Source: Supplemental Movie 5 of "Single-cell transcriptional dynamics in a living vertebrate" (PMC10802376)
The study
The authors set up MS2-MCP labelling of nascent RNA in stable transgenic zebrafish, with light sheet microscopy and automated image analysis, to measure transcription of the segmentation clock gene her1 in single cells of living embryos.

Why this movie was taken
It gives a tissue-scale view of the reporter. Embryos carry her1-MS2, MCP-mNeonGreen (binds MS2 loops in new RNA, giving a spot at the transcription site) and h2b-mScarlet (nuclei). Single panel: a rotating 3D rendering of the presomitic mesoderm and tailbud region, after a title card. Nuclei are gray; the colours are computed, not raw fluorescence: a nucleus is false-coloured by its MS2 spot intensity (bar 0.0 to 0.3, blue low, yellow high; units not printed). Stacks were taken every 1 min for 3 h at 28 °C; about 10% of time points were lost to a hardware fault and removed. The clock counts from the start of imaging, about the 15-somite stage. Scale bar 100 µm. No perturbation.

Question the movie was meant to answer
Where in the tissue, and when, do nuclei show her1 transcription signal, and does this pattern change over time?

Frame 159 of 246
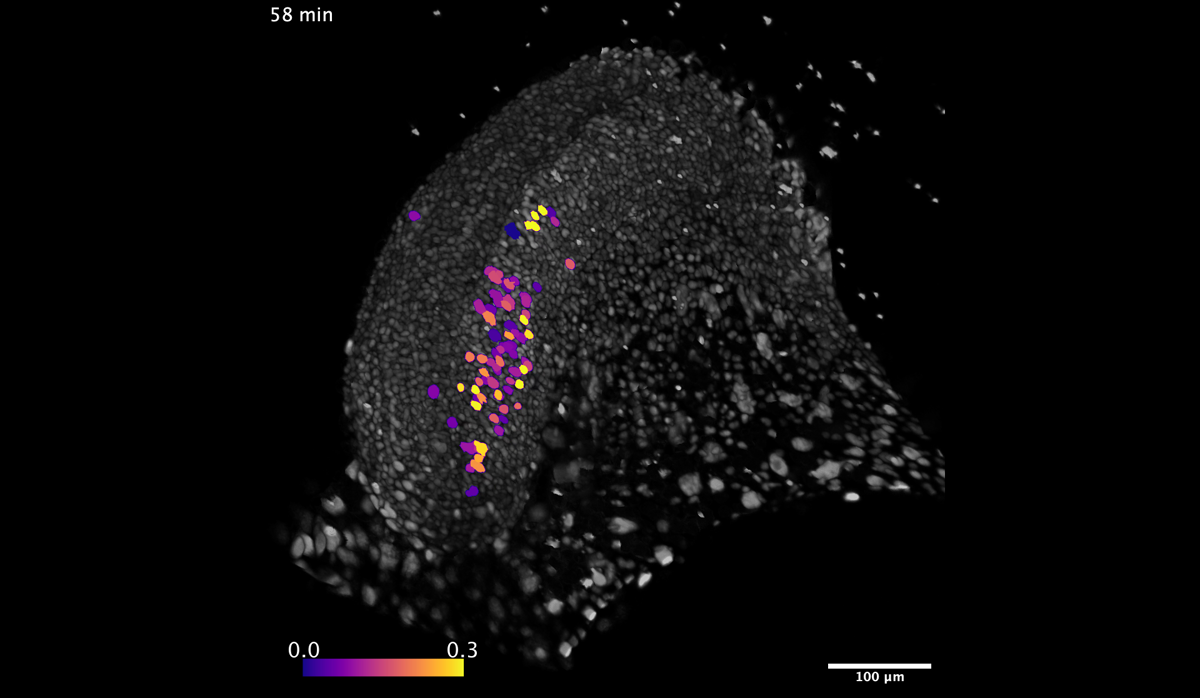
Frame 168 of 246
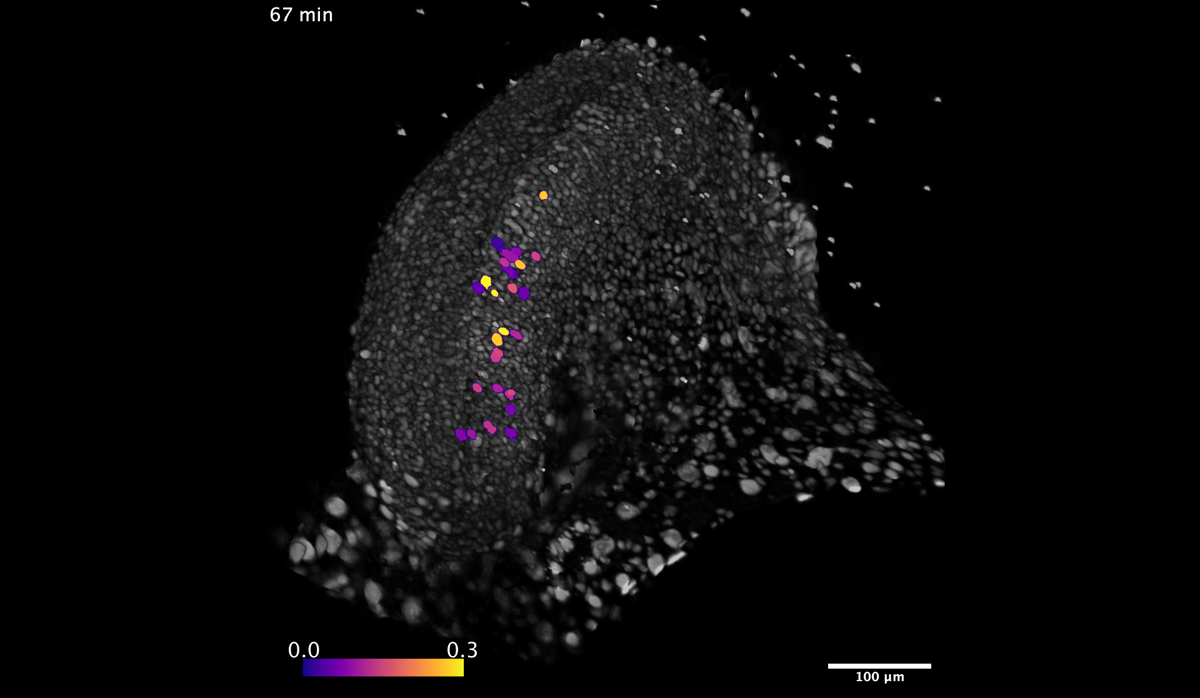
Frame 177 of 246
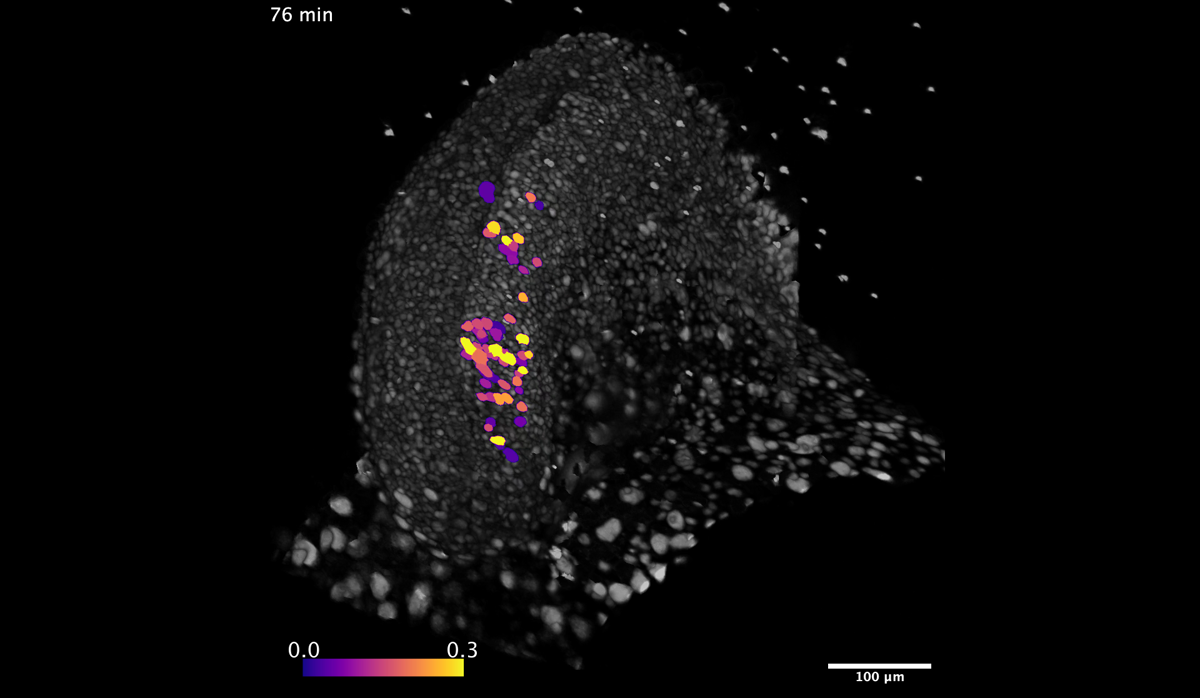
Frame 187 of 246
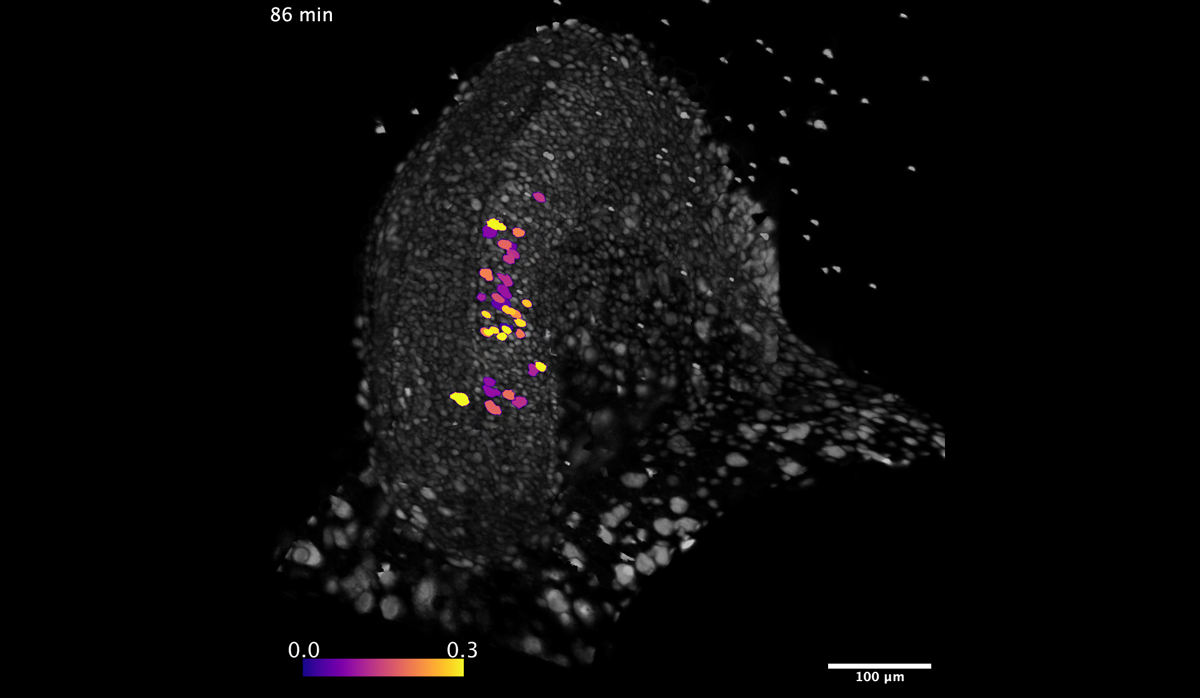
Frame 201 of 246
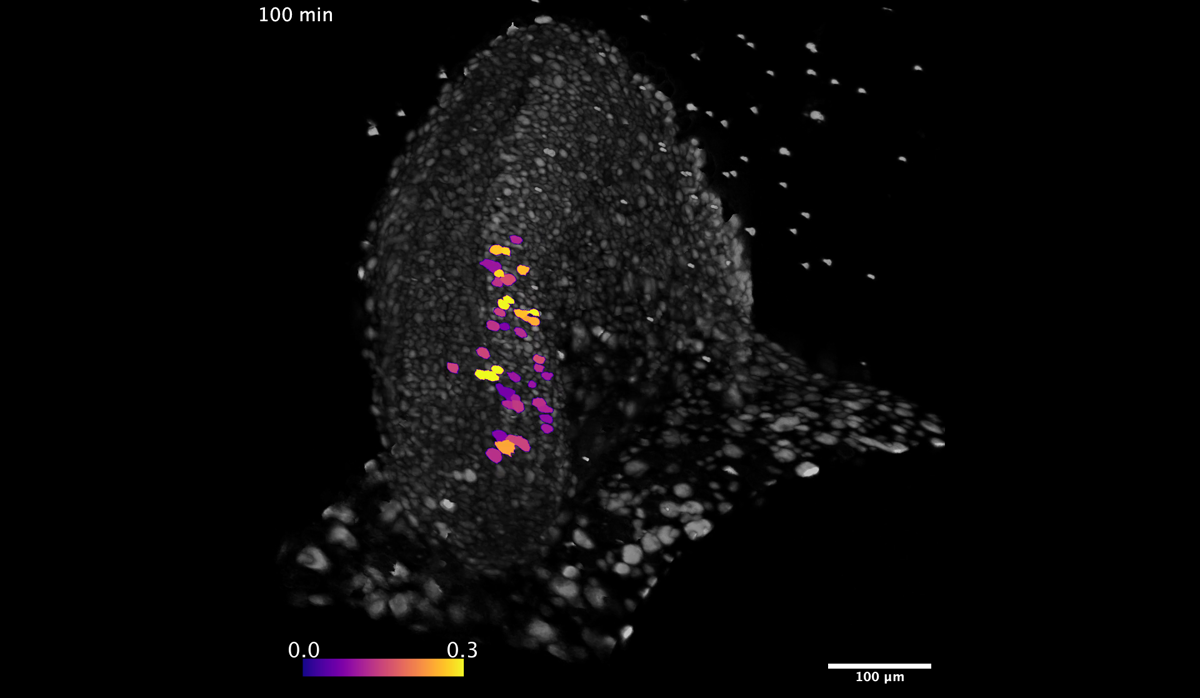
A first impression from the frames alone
Small tailward groups fire off-phase, and at a similar point of each cycle. Seen in frames: a small cluster behind the main zone is active near 58 min, another near 86 min, and a short row near 113 min, with a few weak tailward nuclei near 138 min. Each is about 15-18 min after the preceding posterior onset, so the groups are themselves roughly one cycle apart. Inference: random late repression need not recur at a fixed phase, so this could be a phase-lagged subpopulation, for example cells newly entering from the tailbud, rather than stragglers. The groups are small and their locations vary, so coincidence remains possible.

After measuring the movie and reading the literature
Late tail signals are mostly the fading pulse
In one zebrafish embryo, the few nuclei still showing clock-gene activity late in a cycle near the tail are mostly leftovers of the normal pulse; a handful do switch on late in two of four cycles, which is too few to show a separate delayed group.

Two deciding tests are missing. I could not follow the same nuclei into the next cycle: the attempt failed its own check and the label movie was too dense. No second embryo is shown; the movies measured are two renders of one time series.

The first reader saw small groups of her1-active nuclei tailward of the main zone at about 58, 86, 113 and 138 min, and suggested a phase-lagged population. The nuclei are there. The question is whether they switch on late or stay on late.

Over the tail band as a whole, they mostly switch on with the pulse: 57 of 64 tracks in Movie 4 and 48 of 56 in the main movie begin between 5 min before and 11 min after the band's onset, and 1 of 64 and 1 of 56 begin at +15 to +19 min. There is no second peak.

At the named moments the picture is mixed. In Movie 4, 27 of 38 tracks began early; in the main movie, 12 of 25. Many of the others began beside a nucleus already lit, so they may be broken tracks. Clearly late and new nuclei number 4 of 38 and 3 of 25. None occurs at 58 or 138 min. At 86 min there are 2 of 7 and 1 of 5; at 113 min 2 of 4 and 2 of 3. The 113-min row does speak against my reading: the tail was nearly dark at 111-112 min and then relit. The far tail in that cycle also fails to decline with lag.

So the claim that small groups fire off-phase in each cycle is not supported: clearly late nuclei appear in two of four windows. What remains is the ragged end of a periodic pulse, plus a few late bursts. Sampling a pulse's tail at one lag would give spacing of about one cycle (inference).

The paper already shows this kind of behaviour. Its kymograph has ragged trailing edges; single-cell traces have uneven ends and second bursts, with 8 +/- 3% of cycles carrying two or more; and measured active intervals reach past 20 min, so nuclei lit 15-18 min after onset are expected. It does not discuss a tailward group in the parts I read.

The cause of the late bursts is untested: chance, division, arrival from the tailbud or detection gaps are all open. The printed clock omits lost scans, so intervals are about 10% short. The authors' released nuclear tracks could settle identity.

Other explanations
1. Phase-lagged group entering from the tailbud. For: late new nuclei at 86 and 113 min, including a far-tail nucleus at 113-120. Against: 0 clearly late new nuclei at 58 and 138 min in either render; no second onset peak; varying places. Untested: origin of the cells and whether they rejoin the next pulse. About 7%. 
2. Random late or second bursts as the main cause. For: the 86 and 113 min nuclei; the paper counts 8 +/- 3% of oscillations with two or more bursts, shown in traces. Against: does not explain the early-begun majority in Movie 4. About 13%. 
3. Detection errors or signal loss. For: 4% false positives, 8% false negatives; few tail spots after 100 min; missed detections break tracks and create false late starts. Against: several groups persist for 4 or more frames. About 5%. 
4. Division-delayed cells: not testable here; included in the remaining probability.

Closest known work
Nearest: PMC10802376 (source, opened). Same data; plots the pulse tails and reports noisy single-cell bursts with some second bursts. Left over here: only the tally of when tailward nuclei switch on, which adds no new biology. 
PMC5989725 (passages read): fixed-tissue smFISH; her1/her7 noise rises from posterior to anterior; does not follow timing. 
PMC11643631 (passages read): Her1 protein in single tailbud and PSM cells; a noisy timer starts on leaving the tailbud; no fixed-lag tail subgroup in the passages read. 
PMC4803185 (passages read): isolated tailbud cells are imprecise oscillators; division is thought to add phase noise; culture, protein. 
PMC4654481 (search opening only): stochastic her1/7 expression as the noise source; modelling. 
PMC13522979 (journal version): not available.

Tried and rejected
Optical flow to follow nuclei into the next cycle failed its own check: median error 6.7 px against 8.6 px uncorrected. Its hits (late-onset 4 of 8 and 3 of 6; in-pulse 14 of 26 and 7 of 15) are not used. Movie 2's label colours were looked at for identity but nuclei are too dense and only surface labels show. The a check count merged touching nuclei and was replaced by watershed splitting. Varying the linking distance (6, 9, 12 px) and cut-off (420-470 px) left 0 or 1 switch-on per cycle at +15 to +19, but at y>470 the 96-min cycle has only one track, and it is late. Image y stands in for the body axis, and the two renders' cut-offs are not the same place in the tissue.

